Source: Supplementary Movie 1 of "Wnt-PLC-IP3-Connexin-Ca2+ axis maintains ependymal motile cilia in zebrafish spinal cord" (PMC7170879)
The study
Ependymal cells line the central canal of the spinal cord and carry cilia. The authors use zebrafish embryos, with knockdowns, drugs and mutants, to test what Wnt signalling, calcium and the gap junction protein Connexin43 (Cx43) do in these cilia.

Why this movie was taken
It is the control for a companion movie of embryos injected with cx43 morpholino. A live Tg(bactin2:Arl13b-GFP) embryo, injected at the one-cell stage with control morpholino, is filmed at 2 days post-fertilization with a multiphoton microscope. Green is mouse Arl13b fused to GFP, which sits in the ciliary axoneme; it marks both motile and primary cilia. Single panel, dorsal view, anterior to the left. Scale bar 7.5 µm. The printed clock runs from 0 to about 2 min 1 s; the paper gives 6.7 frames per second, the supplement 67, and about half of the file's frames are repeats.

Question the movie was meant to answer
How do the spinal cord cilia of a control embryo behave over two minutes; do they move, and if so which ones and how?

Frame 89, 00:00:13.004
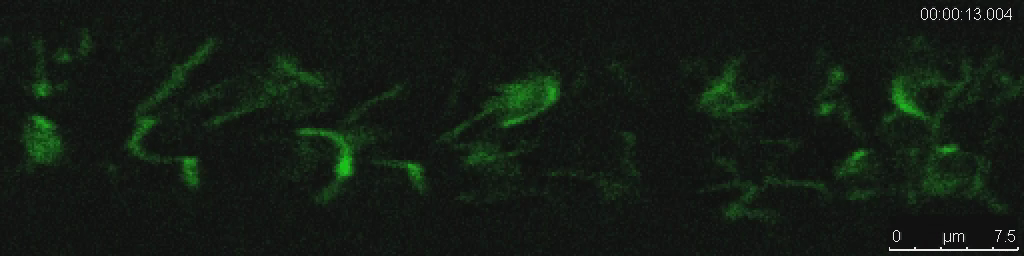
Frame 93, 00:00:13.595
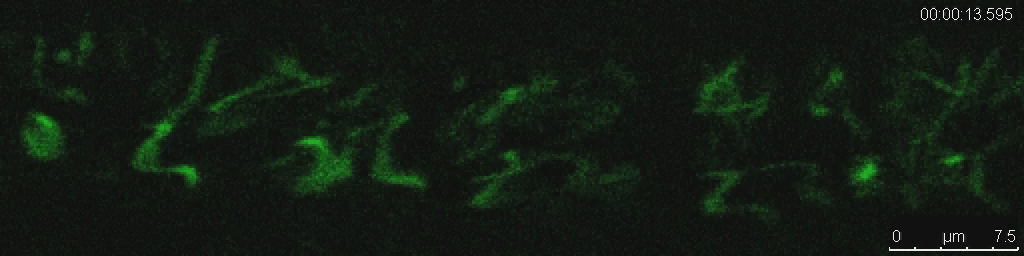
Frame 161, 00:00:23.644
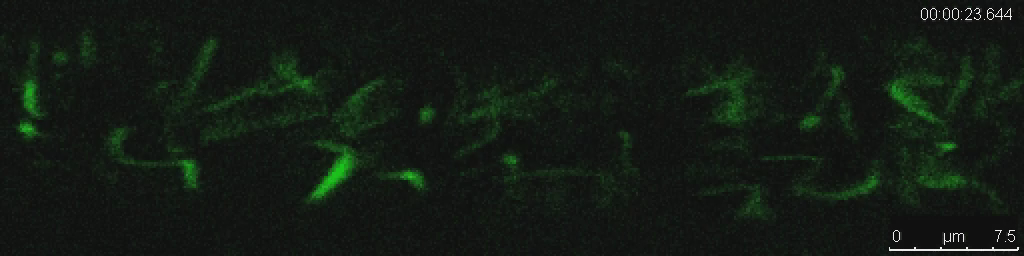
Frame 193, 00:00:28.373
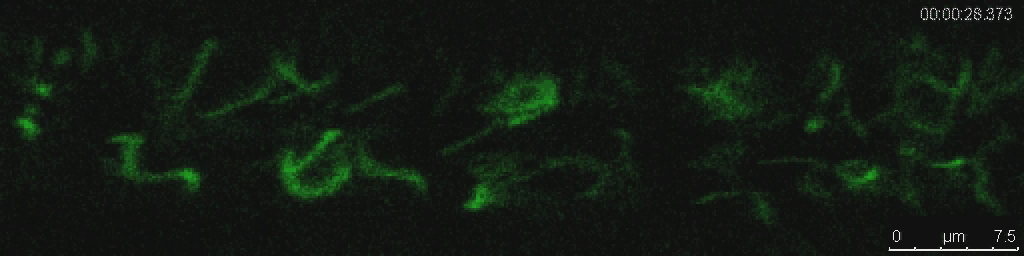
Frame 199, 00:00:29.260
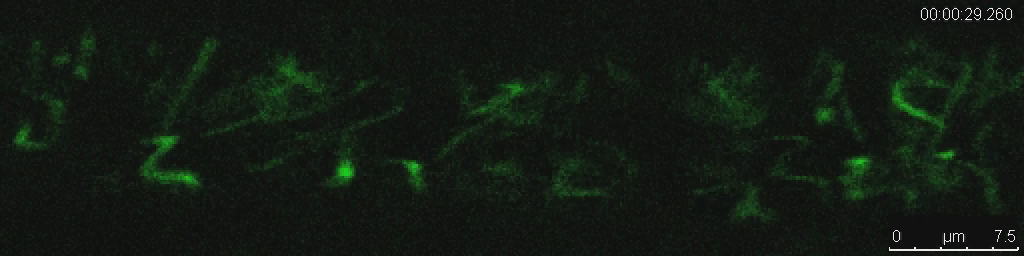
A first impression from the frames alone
Zigzags nearly always have the same handedness (Z, hardly ever S), which may record an asymmetric beat. Seen: in the sampled frames, several separate cilia repeatedly show a Z, with two near-horizontal arms joined by one diagonal of the same slant (zigzag cilium at 24, 117, 211, 445, 725, 743; third cilium at 93, 234, 678, 702, 795, 819; others at 445 and 819). I could not pick out clear mirror-image S shapes. Established: in a raster scan, a shaft moving faster than the slow scan axis is drawn as position against time. Inference: a symmetric to-and-fro beat should draw both diagonals about equally. One favoured diagonal suggests a slower sweep one way and a quicker one the other way, or a bend travelling from base to tip with fixed chirality. The earlier notes used arm spacing only for a rough frequency and did not use the handedness. Shared resting tilt of the shafts could give the same bias.

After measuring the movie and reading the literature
Zigzag cilia: mostly lean and scanning
In this laser-scanned movie, beating spinal-canal cilia on one wall are drawn as Z shapes more often than S shapes, which the lean of the cilia can produce without any uneven beat; only 1 of 6 cilia tested keeps clear signs of a slow sweep one way and a fast return.

The zigzags are real: each is a cilium moving while the laser descends the image. Against exact mirror templates, Z outnumbers S in 8 of 8 lower-edge regions, strongly in 5, led by 107:2 and 92:1. On the upper edge 2 of 5 regions favour S. A simpler count of diagonal pixels gave a weak or contrary bias. 'Hardly ever S' holds for part of one wall in one embryo.

The first reader suggested an uneven beat. The decisive tests, rotating the scan or filming with a fast camera, cannot be run here. Lower-edge cilia lean up and to the left, and a simulated beat that is perfectly even in time, with this lean, draws Z and no S. Hung from the top it draws mainly S, and upright it draws both. Handedness therefore needs no uneven beat.

A better test sorts scans by beat phase, so that one image row shows the motion without scan distortion. In 5 of 6 lower-edge cilia the shaft moves left for much longer than right, and this repeats in separately sorted halves of the movie; the sixth (C) is unresolved. I first read this as a slow and a fast stroke. A further simulation weakened that: a cilium circling evenly on a tilted cone, seen obliquely and partly out of focus, gives the same one-sided timing as D, E, G and much of B. The length of the fast arms, which I had used against the cone, does not discriminate, since cones draw long arms too.

One cilium remains. The anterior zigzag cilium moves left for 0.68-0.83 of its cycle (0.62-0.80 in halves). Symmetric planar waves reached 0.66 and the cones 0.63. A simulated 25% fast stroke reached only 0.73, so the calibration is imperfect and dim rightward sweeps are under-counted. De-sheared snapshots show it lying down slowly and rising quickly, but reversing the assumed scan direction would swap these.

Seen: the Z bias, its partial reversal, and one-sided timing. Inferred: lean as the main cause of handedness. Untested: a true power stroke.

The paper shows only unannotated stills and reports less beating after cx43 knockdown; its supplement has no beat kinematics. The nearest work, PMC5544429, already reads cilium orientation from scan artefacts in Kupffer's vesicle and links cone tilt to working and recovery phases. What is left is a caution about reading zigzags, and one cilium worth filming fast.

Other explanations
1. Lean plus scanning with a symmetric planar beat. For: Z without S on the lower edge, reversal when based at the top. Against: A's timing exceeds the planar-wave limits (L 0.66, L/(L+R) 0.78), and sorted simulations keep 0.15-0.32 rightward time against 0-0.10 in A, B, D, E and G. Fast, dim sweeps are under-counted in the data, so this is not decisive. Sole cause: about 25%.

2. Uniform rotation on a tilted cone, seen obliquely with loss of focus. For: most cones gave left 0.4-0.6 with right near 0-0.1, as in D, E and G and much of B; D's envelope is round and K draws rings. Cones draw arms at radius 78-94 px, so the arms seen (46-78 px) do not exclude it. Against: A's 0.68-0.83. Some cones also gave the opposite sign, so the analysis is sensitive to phase-ordering and time-sign errors. Main cause of the one-sided timing in D, E, G and perhaps B: about 50%; in A: 25%.

3. Travelling bend of fixed chirality. A wave raises the left fraction to 0.63-0.66 at most. It may contribute; alone about 10%.

4. A temporally unequal planar stroke. For: A's timing; de-shearing gives single curved shafts that lie down slowly and rise quickly. De-shearing does not separate it from rival 2. A: about 55%; others: 25%.

5. Repeats, compression or noise: under 2% (unique frames; 107:2 against mirror).

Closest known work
Nearest: PMC5544429 (opened). Zebrafish Kupffer's vesicle cilia, Arl13b-GFP. It deliberately uses the laser-scan artefact to read cilium orientation and states that a tilted conical rotation divides the cycle into working and recovery parts. This covers the method idea and rival 2. It does not, in the passages read, sort scans by phase or time the sweeps.

PMC6989091 (opened): central canal at 30 hpf; caudal tilt 62.6 deg, 38.1 Hz median, some irregular kymographs. Same cilia; no sweep durations found.

PMC10617989 (opened): 3 dpf canal cilia, caudal tilt on both walls, about 11 Hz with a 40 Hz camera; calls for finer kinematics.

PMC5608511 (opened): slow-scan two-photon shows beat trajectories in Kupffer's vesicle.

PMC9495466 (opened): flow model with asymmetric motion from 2 dpf zebrafish brain ventricle.

PMC3555703 (opened): rat ependymal cilia, planar power and recovery strokes by high-speed video.

Left as new: showing that Z/S handedness follows from lean and scan direction in canal cilia, and one cilium whose phase-sorted timing exceeds the symmetric models tried.

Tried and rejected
- Arm radius as a test against conical rotation: rejected, because arms were found in almost every scan and simulated cones draw equally long arms.
- My earlier claim of unequal strokes in most lower-edge cilia: withdrawn, cones reproduce it.
- Diagonal-pixel counts: weak or contrary, confounded by the base segment.
- First template run gave no output; smaller set in a check.
- First phase ordering had local inversions in A; annealed ordering used.
- Upper-edge cilia and morphant blobs: phase sorting not clean.
- Beat frequency not claimed: line time unknown to about a factor of 2.
- De-shearing fixes the product of scan and time direction, not each alone.

